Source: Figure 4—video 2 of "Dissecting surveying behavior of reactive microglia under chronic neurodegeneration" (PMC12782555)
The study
The authors infect mice with the mouse-adapted prion strain SSLOW, cut acute slices of cerebral cortex at different disease stages, and use time-lapse imaging to study how microglia behave around neurons.

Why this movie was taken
It follows an individual cell in a slice from a Cx3cr1/EGFP mouse at the late sub-clinical stage (111–113 days after intraperitoneal infection). EGFP (green) replaces part of the Cx3cr1 gene and labels myeloid cells, including microglia. Hoechst (blue) stains nuclei and is used to show neuronal nuclei. There is one panel: a dashed rectangle marks the EGFP-positive cell of interest at the start, and numbered dashed circles (1–5) mark neurons. Slices were imaged as z-stacks (10 planes, about 2 µm apart) with a 10x objective, one frame every 5 min for 3 h. Scale bar 20 µm. The file looks like a screen recording; the player clock is playback time, not experiment time.

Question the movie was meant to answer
How do the position and shape of the marked EGFP-positive cell change, if at all, over time, and what contact, if any, does it have with the circled neurons?

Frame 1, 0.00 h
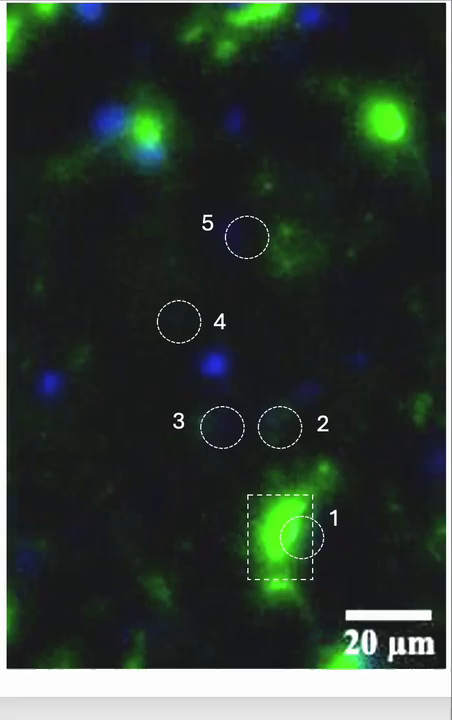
This slice holds cortical microglia among neurons that have been exposed to prions for months but before overt disease. Cx3cr1-driven EGFP fills myeloid cells, most of them probably microglia here, while Hoechst marks nuclei. In young healthy cortex, microglia largely keep their somata in place (PMC13365027) and survey by extending and retracting fine, branched processes. In other work that baseline survey needs the THIK-1 potassium channel rather than P2Y12, whereas P2Y12 is needed to direct processes to damaged tissue (PMC5783715). In prion disease microglia turn reactive, with fewer processes, and their bodies partly wrap around neurons (PMC11601909). The recording asks whether such a cell stays with one neuron or moves its whole body among several.

At the start, the marked cell already looks reactive rather than ramified: its elongated body, roughly 15–20 µm long, carries short, stout extensions at both ends. Its inner edge curves along neuron 1 and overlaps part of its circle, suggesting close body-to-body apposition, though stacked planes 2 µm apart cannot prove membrane contact or engulfment. Neurons 2–5 have no evident contact with this cell; their Hoechst signal is very faint, so I rely on the authors' circles. An elongated, two-ended shape would suit migration, but one frame cannot show movement.

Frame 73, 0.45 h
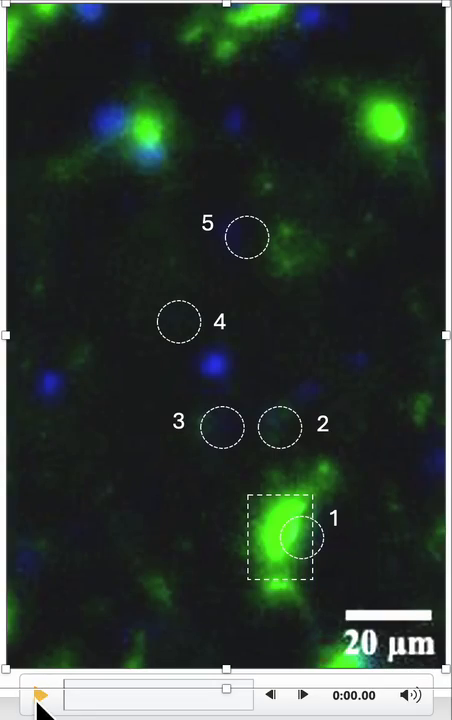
The marked cell cannot yet be judged stationary, because the recording has probably not begun to play. The player still reads 0:00.00 and every cell is unchanged down to the faintest EGFP-positive processes. Live microglia sampled every 5 min would normally show at least some remodelling of their process tips, so this looks like the same first time point held on screen, not 27 minutes of biological rest.

The starting state therefore stands: the reactive cell's body lies curved against neuron 1, with short extensions at both ends, and it has no evident contact with neurons 2–5. Whether that apposition is a lasting attachment or a brief stop during migration remains open. The time labels probably run ahead of the experiment by about this much, so any speed worked out from them later would be unreliable.

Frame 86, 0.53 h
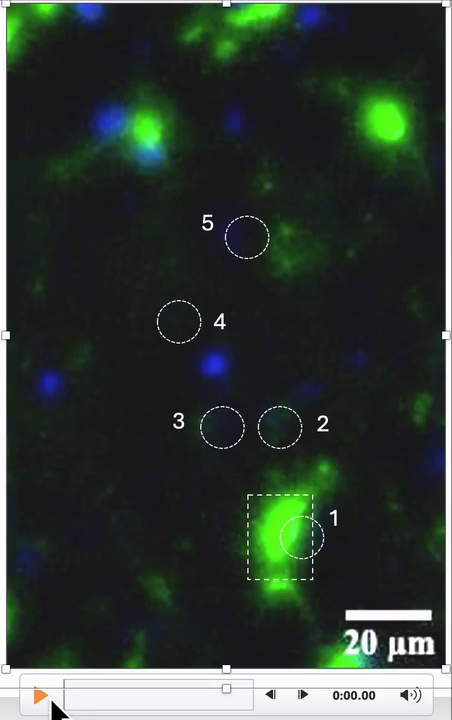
The marked microglia-like cell shows no new behaviour here: its body still curves along neuron 1, its short end extensions keep the same outline, and neurons 2–5 remain without evident contact. The neighbouring EGFP-positive cells are equally unchanged and the player still reads 0:00.00, so this is almost certainly the same first time point still held before playback. It is not evidence that the cell is anchored to neuron 1 or that its process dynamics have stopped.

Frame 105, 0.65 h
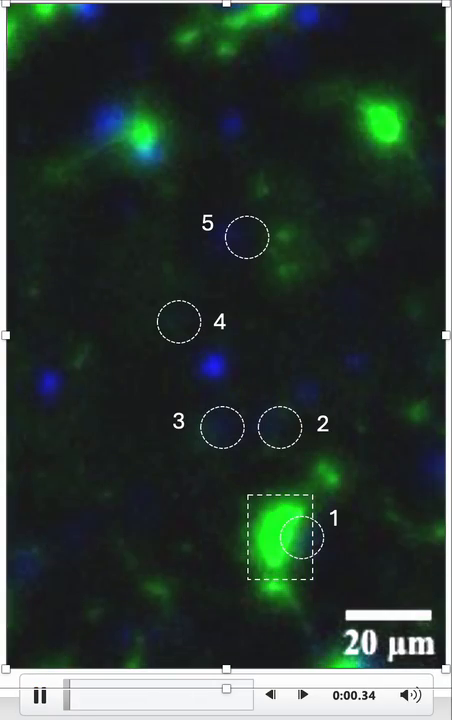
Playback has now started, and the marked cell is reshaping its processes while its body stays beside neuron 1. All the change comes in one step, probably a single 5-min imaging interval. The extension toward neuron 2's side gathers into a brighter, two-lobed tip with a dimmer link to the body, without evident contact with neuron 2. The body looks slightly fuller, and its inner edge is now more clearly concave around a faint Hoechst signal inside circle 1, which supports close apposition to that neuron.

Neighbouring EGFP-positive cells also change outline, and fine processes appear elsewhere, so the tissue looks live. Actin-driven extension and retraction would fit this speed. The bright neighbouring somata do not become sharper, so a focus shift is an unlikely main cause. Nuclei brighten across the field, more likely because Hoechst is still entering them. The body has not clearly moved, so this is local remodelling, not yet migration, and one step cannot show whether the cell is staying or preparing to leave.

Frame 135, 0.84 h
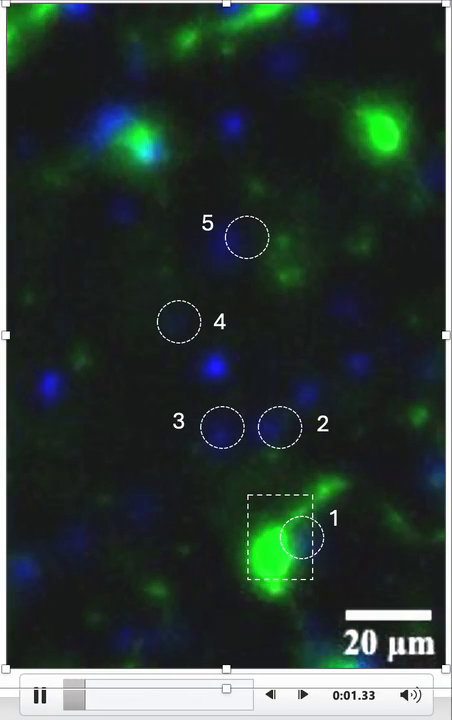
The marked cell is now shifting its body as well as its processes. Over three imaging steps, probably about 15 min, its crescent-shaped soma tapers at the end nearer neuron 2, becomes compact and rounded, and settles about 5 µm farther from neurons 2–5. It takes over the space of the short rear extension. Nearby nuclei barely move, so slice drift does not explain this. More nuclei appear because Hoechst signal climbs step by step across the field, so dye is probably still loading; EGFP-positive outlines do not sharpen with it, which argues against the cells coming into focus.

The tip on neuron 2's side stays near its place and lengthens outward, now joined to the soma by a thin process skirting neuron 1. This supports its belonging to the same cell. The soma still borders neuron 1, so the cell has changed its hold without evidently leaving. Actomyosin contraction probably pulls the soma together while the process remains anchored or explores. Whether this starts migration or is a brief rearrangement is open; neurons 2–5 remain without evident contact.

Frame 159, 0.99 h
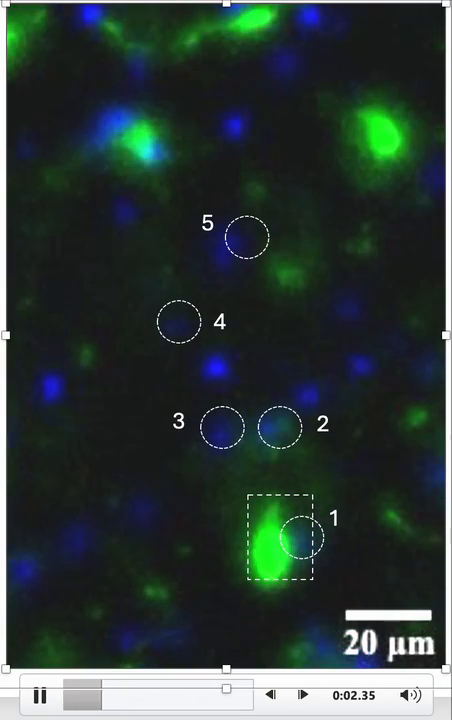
The marked cell gives up one process and starts another in a new direction, which looks like repolarisation. Over three imaging steps, probably about 15 min, the long process skirting neuron 1 first disappears except for a stub, then the stub and the short rear extension are absorbed, leaving a smooth oval soma. In the last step the soma narrows and sends a tapered protrusion, roughly 5 µm long, toward neurons 2 and 3. Actomyosin-driven withdrawal followed by actin-driven protrusion would fit this sequence, though the process may partly have left focus; a fine process nearby stays visible.

The soma still borders neuron 1, but along a shorter, flatter edge, so its hold has probably loosened. This weakens the earlier idea that the first process was anchored. Faint EGFP signal now overlaps neuron 2, but with no visible link to the marked cell, so contact is unproven. The cell looks poised to move, but its body has not yet travelled.

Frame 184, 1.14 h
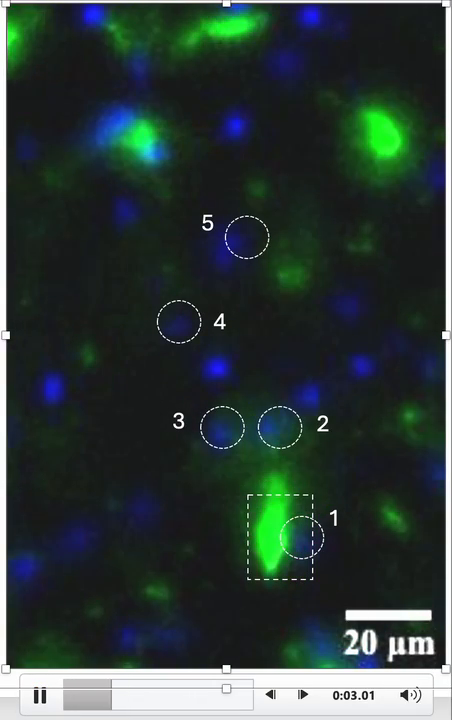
The marked cell has begun moving its body toward neurons 2 and 3, following the protrusion it had just sent that way. Over two imaging steps, probably about 10 min, the soma first slims while a faint extension reaches forward. The extension then brightens and thickens, and the soma becomes a spindle. The front advances roughly 7 µm but the rear only 2–3 µm, while nearby nuclei hold still, so the cell is stretching as it starts to travel, and slice drift does not explain it. Front protrusion followed by rear withdrawal supports the repolarisation suggested earlier. Actin assembly at the front and actomyosin contraction behind probably drive it, squeezing cytoplasm forward; neither is labelled here.

The widest part of the soma still borders neuron 1, so the cell is sliding past it rather than fully detached. The tip lies about 5 µm short of neuron 2's circle. The diffuse EGFP signal around neurons 2 and 3 could be out-of-focus processes, so contact there remains unproven, as does any guiding signal from those neurons.

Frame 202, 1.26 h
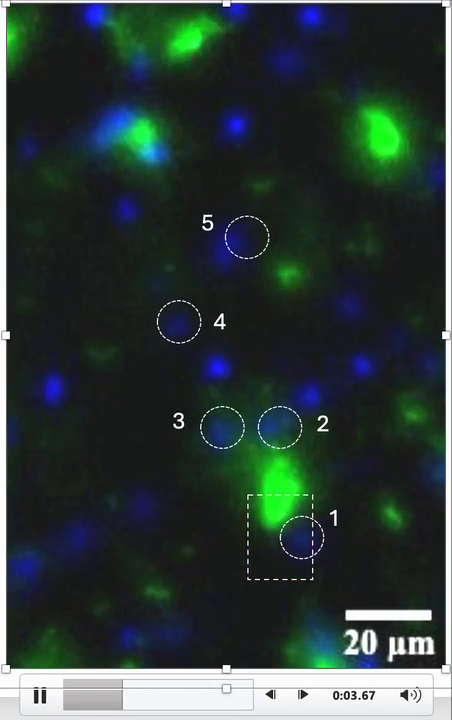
The marked cell completes a step of body migration, pulling its rear past neuron 1 and bringing its soma close to neuron 2. In the first of two imaging steps, the cytoplasm fills and broadens the front while the rear thins to a short tail ending in a small spot, almost where the old rear lay. In the second, the tail disappears and the soma shortens from about 22 to 17 µm. The rear thus advances about 11 µm but the front only about 5–7 µm, with nearby nuclei still. This sequence suggests that the tail stayed briefly attached until actomyosin contraction, probably, released it.

Only the rear corner of the soma now borders neuron 1, whose Hoechst signal remains in place, so their apposition was temporary and the cell did not carry that nucleus away. The front lies about 2 µm from neuron 2's circle, with faint EGFP reaching it, so contact is possible but unproven. Another EGFP-positive cell also shifts its body while others stay put, so mobility varies between cells.

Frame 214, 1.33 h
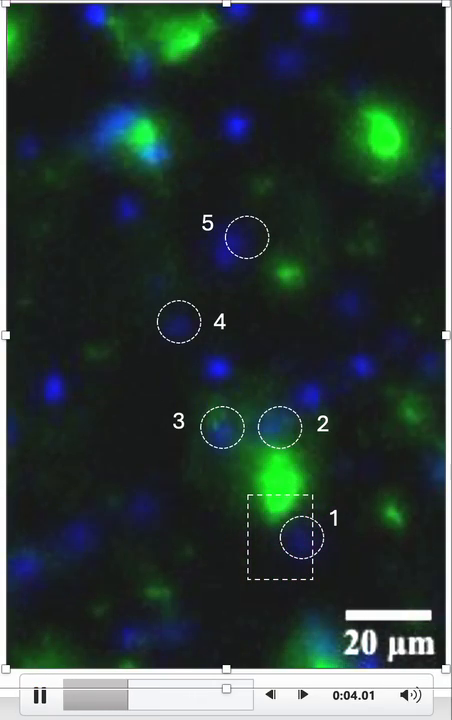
The marked cell shifts its soma slightly farther from neuron 1 and up against neuron 2's side, losing its last evident overlap with neuron 1. In one imaging step, probably 5 min, the whole bright soma moves about 2 µm: its rear advances 2–3 µm and its front 1–2 µm, so it shortens by only about 1 µm or less while becoming slightly fuller. Nearby nuclei stay put, and a dim fringe remains where the rear lay, perhaps membrane still being withdrawn. Continued actomyosin contraction at the rear, with little front protrusion, would explain this.

The front now sits within about 1 µm of neuron 2's circle, its EGFP glow bridging the gap, so contact is more likely, though blur could also bridge it. Whether neuron 2 holds the cell or the cell is only pausing is open. A small EGFP-positive spot appears over neuron 3 with no visible link to the soma; it could be a process tip of this cell or of another.

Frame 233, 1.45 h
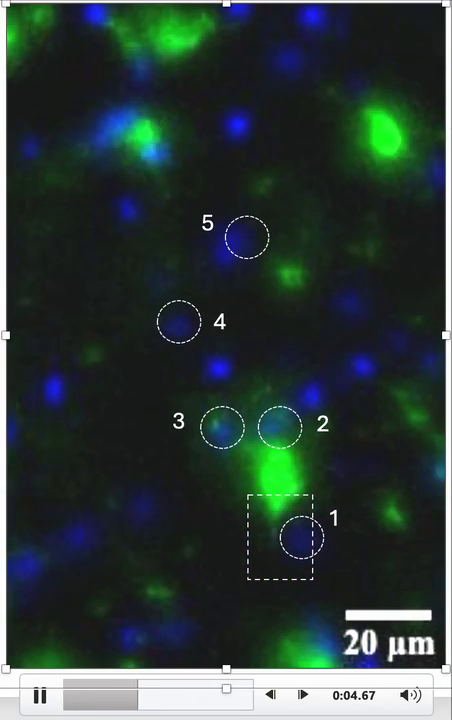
The marked cell has slowed sharply and is settling against neuron 2 rather than moving past it. Over two imaging steps, probably about 10 min, its front edges forward only 1–2 µm, enough to reach the border of neuron 2's circle. The rear first draws in slightly, then sharpens into a short point directed back past neuron 1. The soma therefore ends slightly longer and tapered, with little net displacement.

The point may be a small new rear process, or membrane still held by an old adhesion and stretched as the front advances; a very faint patch beyond it, beside neuron 1, could be a remnant. The soma itself does not return to neuron 1. Continuous EGFP signal up to neuron 2 strengthens the case for contact, although blur still prevents proof, and the soma is not yet curving around that neuron.

The EGFP-positive spot over neuron 3 persists, still without a visible link. Nearby, another EGFP-positive process lengthens and then partly shortens, so slowing of this cell does not reflect a general loss of motility.

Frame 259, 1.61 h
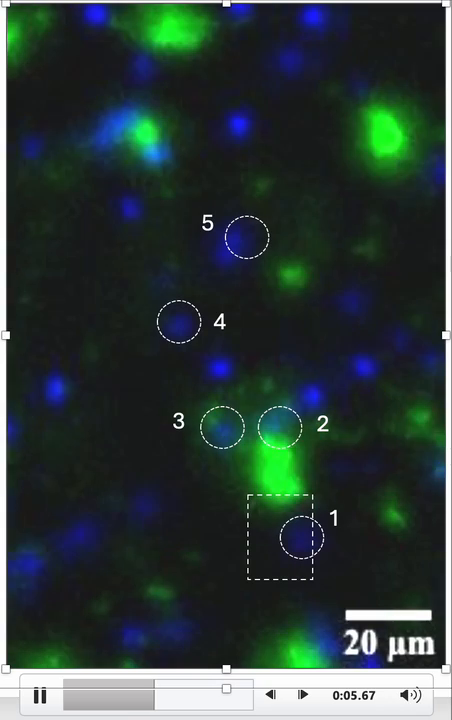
The marked cell gives up its last rearward point and stays parked against neuron 2. Over three imaging steps, probably about 15 min, the point facing neuron 1 is absorbed in the first, advancing the rear edge about 2 µm and leaving a blunt end. The faint patch beside neuron 1 then fades. This favours a trailing remnant, probably released from an old adhesion and drawn in by actomyosin contraction, over a new rear process.

The front advances only about 1–2 µm and narrows to a taper overlapping the edge of neuron 2's circle. Contact looks likely but remains unproven, and the soma is not yet curving around that neuron.

The spot over neuron 3 dims, while small EGFP-positive spots appear just beyond neurons 2 and 3. They could be fine process tips of this cell probing around both neurons, but no link is visible. A neighbouring EGFP-positive process also reaches toward neuron 2, so another cell could be their source.

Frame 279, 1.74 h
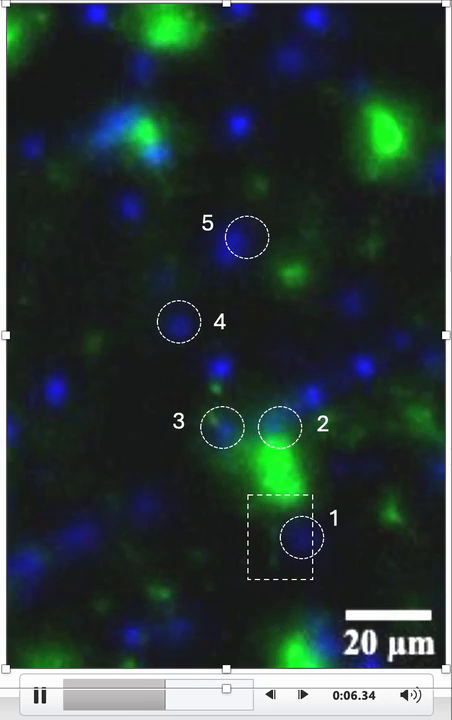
The marked cell stays parked against neuron 2 but begins to spread sideways on neuron 3's side. Over two imaging steps, probably about 10 min, its front and rear hardly move. In the second step a dim EGFP shoulder, roughly 3 µm wide, appears along the flank facing neuron 3. Actin-driven spreading, perhaps a new broad protrusion, would fit this, though blur from another plane could add to it. The soma still does not curve around neuron 2, so contact remains likely rather than proven.

The EGFP-positive spot just beyond neuron 3 becomes clearer while those beyond neuron 2 fade. This would suit probing process tips, but no link to the marked cell is visible. A very faint trace returns beside neuron 1, so the earlier fading there may have been partly focus, weakening the remnant explanation.

A distant EGFP-positive cell shows a round bulb at one time point that is largely gone at the next, perhaps a rapid extension and withdrawal.

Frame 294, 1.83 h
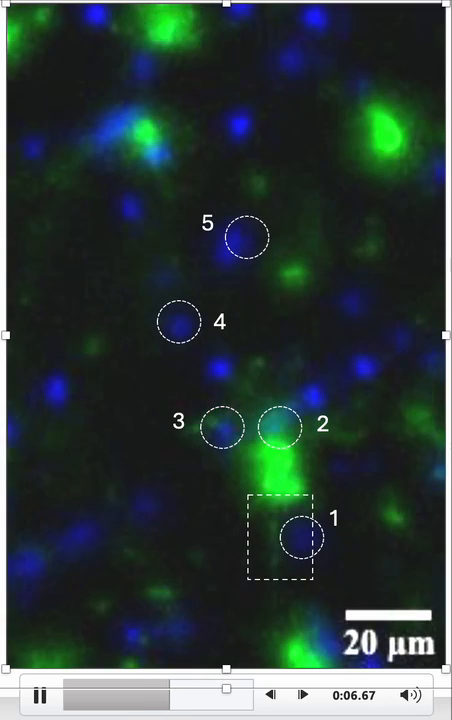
The marked cell withdraws its sideways spread toward neuron 3 and stays parked against neuron 2. In one imaging step, probably 5 min, the dim shoulder facing neuron 3 largely disappears and the rear squares off, while front and rear shift by no more than about 1 µm. The shoulder was therefore a short-lived ruffle or probe, or blur from another plane, rather than the start of a turn. Balanced cortical actin assembly and contraction could reshape the soma like this without moving it.

EGFP signal strengthens over neuron 2, overlapping its Hoechst signal, and faint patches appear just beyond it. A thin sheet or process spreading over or under neuron 2 would explain this and make contact more likely, but overlap in stacked planes cannot separate it from blur. The spot beyond neuron 3 vanishes, in keeping with a mobile tip or a focus change. The faint trace beside neuron 1 persists, so a thin rearward strand remains possible, though its link to the soma is unproven.

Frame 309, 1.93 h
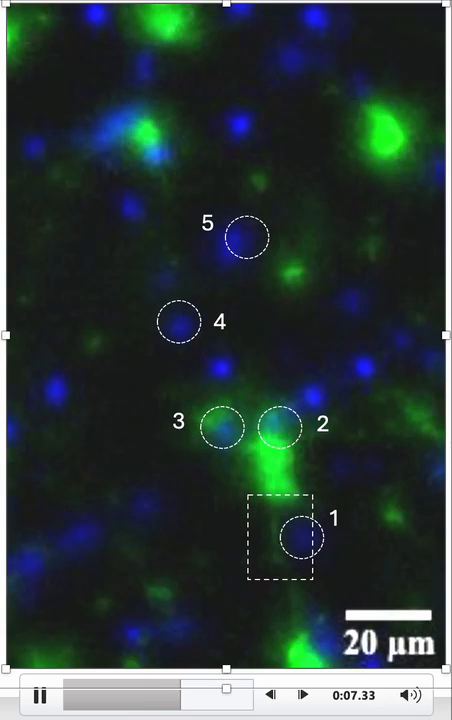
The marked cell is reshaping toward neuron 3 while its soma stays beside neuron 2. Over two imaging steps, probably about 10 min, the front first narrows and leans toward the gap between neurons 2 and 3. Then the whole soma slims by roughly 2–3 µm, its rear corner facing neuron 1 draws in slightly, and its length hardly changes.

Meanwhile, EGFP-positive spots at neuron 3's border give way to a broader patch over that neuron's far side, overlapping its Hoechst signal. Cytoplasm may be moving from the soma into a thin process that reaches around neuron 3, driven by actin assembly in front and contraction behind. This strengthens the earlier idea that the spots there are this cell's tips, but the link remains too faint to prove, and another cell's process or a focus change could contribute. Signal over neuron 2 persists, so the cell may be touching both neurons.

Near neuron 1, a different EGFP-positive cell tapers and sends a faint extension toward the vacated area, without evident contact.

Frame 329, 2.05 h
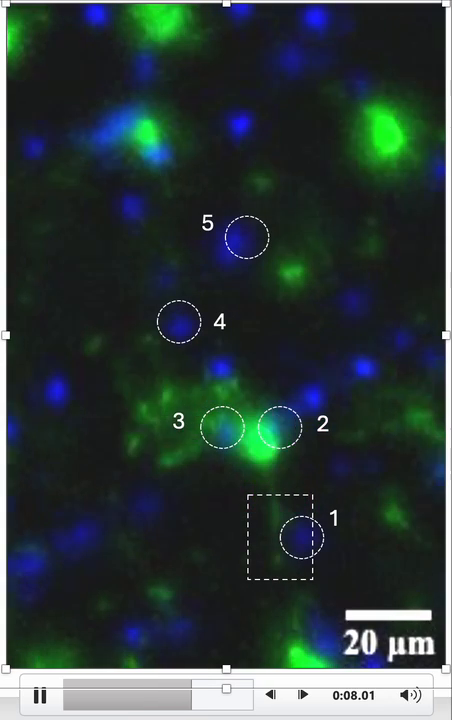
The marked cell resumes migration, drawing its soma into the gap between neurons 2 and 3 behind a broad, branched front. Over two imaging steps, probably about 10 min, its rear advances roughly 3–4 µm each time and the soma rounds up. Meanwhile, EGFP-positive processes first form an arc around neuron 3's far side, then become a lacy fan reaching about 20 µm beyond that neuron, faintly toward neuron 4. Nearby nuclei stay put. The front and soma signals now nearly merge, which strongly supports the earlier idea that the spots near neuron 3 were this cell's process tips. Actin-driven branching probably explores and anchors ahead, while actomyosin contraction pushes the soma forward.

The soma still overlaps neuron 2's edge and nearly reaches neuron 3, so contact with both is likely; neuron 3 may be partly enclosed, but engulfment is not shown. A faint strand now runs from the soma's rear past neuron 1, favouring a trailing process, although the cell beyond neuron 1 could contribute.

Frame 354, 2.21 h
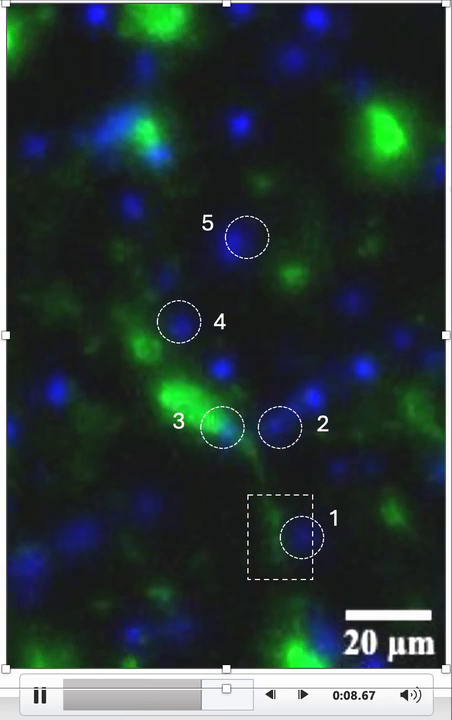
The marked cell breaks away from neuron 2 and makes its fastest move so far, carrying its soma across neuron 3 and toward neuron 4. Over two imaging steps, probably about 10 min, the soma advances roughly 7 µm and then 10 µm. First it leaves neuron 2 and its EGFP covers neuron 3's nucleus, while new spots appear near neuron 4. Then most of it passes beyond neuron 3 as a spindle about 20 µm long. Both neurons' Hoechst signals stay in place, so contact at neuron 2 was temporary and the cell carried neither nucleus away. Hoechst signal over neuron 3 is briefly brighter while the soma covers it, perhaps because the cell's own nucleus passes over or under that neuron.

The lacy fan collapses except on neuron 4's side, where a rounded bulb forms within about 2 µm of that neuron. The cell thus appears to explore widely, keep one branch and send its soma along it, probably by actin-based anchoring ahead and actomyosin contraction behind. The bulb's link to the soma is faint, and contact with neuron 4 is unproven.

The strand toward neuron 1 stays aligned with the departing rear, which strengthens the case for a trailing process.

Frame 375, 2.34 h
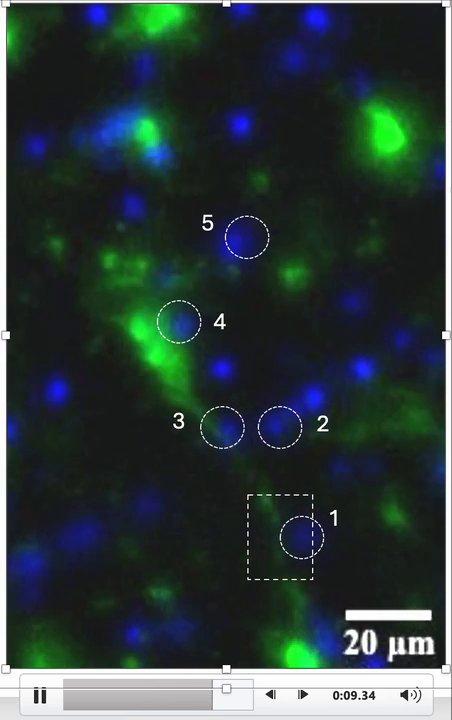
The marked cell carries its soma alongside neuron 4 while its front already explores beyond it. Over two imaging steps, probably about 10 min, the soma first stretches into a spindle clear of neuron 3's nucleus, behind a broad, dim, branched fan. It then moves roughly 10 µm more, its bright part reaching neuron 4's border and its rear narrowing to a tail that still ends at neuron 3. The soma now occupies the earlier bulb's position, which supports that bulb as this cell's leading process. Branching actin networks probably scout ahead, and actomyosin contraction draws cytoplasm after them.

The fan then condenses into EGFP-positive knobs beyond neuron 4, about 12–15 µm ahead of the bright soma. Neuron 4's nucleus stays put; contact is likely, but not engulfment. Neuron 5 is still without evident contact.

The strand between neurons 3 and 1 dims, so the trailing process is probably thinning or releasing. The cell beyond neuron 1 now extends a process toward that neuron and could supply the signal remaining there.

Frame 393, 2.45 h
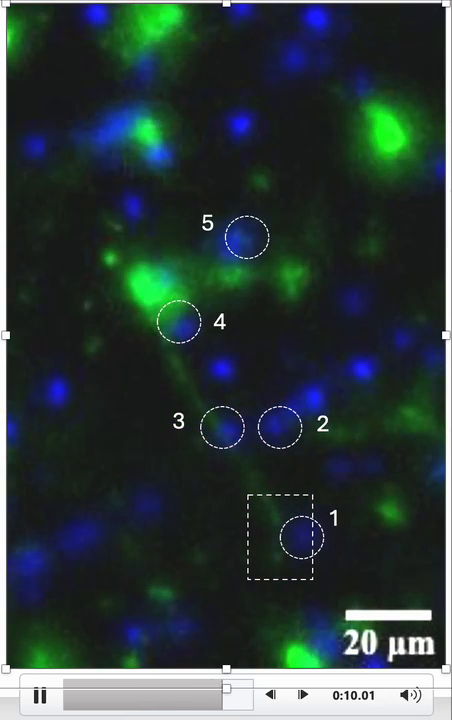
The marked cell pivots around neuron 4, moves beyond it and turns its front toward neuron 5. Over two imaging steps, probably about 10 min, the soma first draws in its broad tail and hugs neuron 4's side, with EGFP overlapping the circle. It then advances roughly 7 µm to the far side as a compact body, still bordering neuron 4, whose nucleus stays put. Contact is therefore likely but brief, without engulfment. A diffuse Hoechst haze shifts with the soma, probably the cell's own nucleus, although EGFP bleed-through could contribute.

Ahead, the fan shrinks to a small spot, while a new branch grows sideways just short of neuron 5, toward an EGFP-positive patch already present there and possibly another cell's. Faint EGFP may overlap neuron 5, so contact is possible. Keeping one branch and withdrawing the others again appears to set direction, probably through actin growth there and actomyosin contraction behind.

A thin strand still runs from the soma past neuron 3 to neuron 1, even as the cell beyond neuron 1 withdraws its process. This favours a trailing process roughly 55–60 µm long and weakens my suggestion that it was releasing.

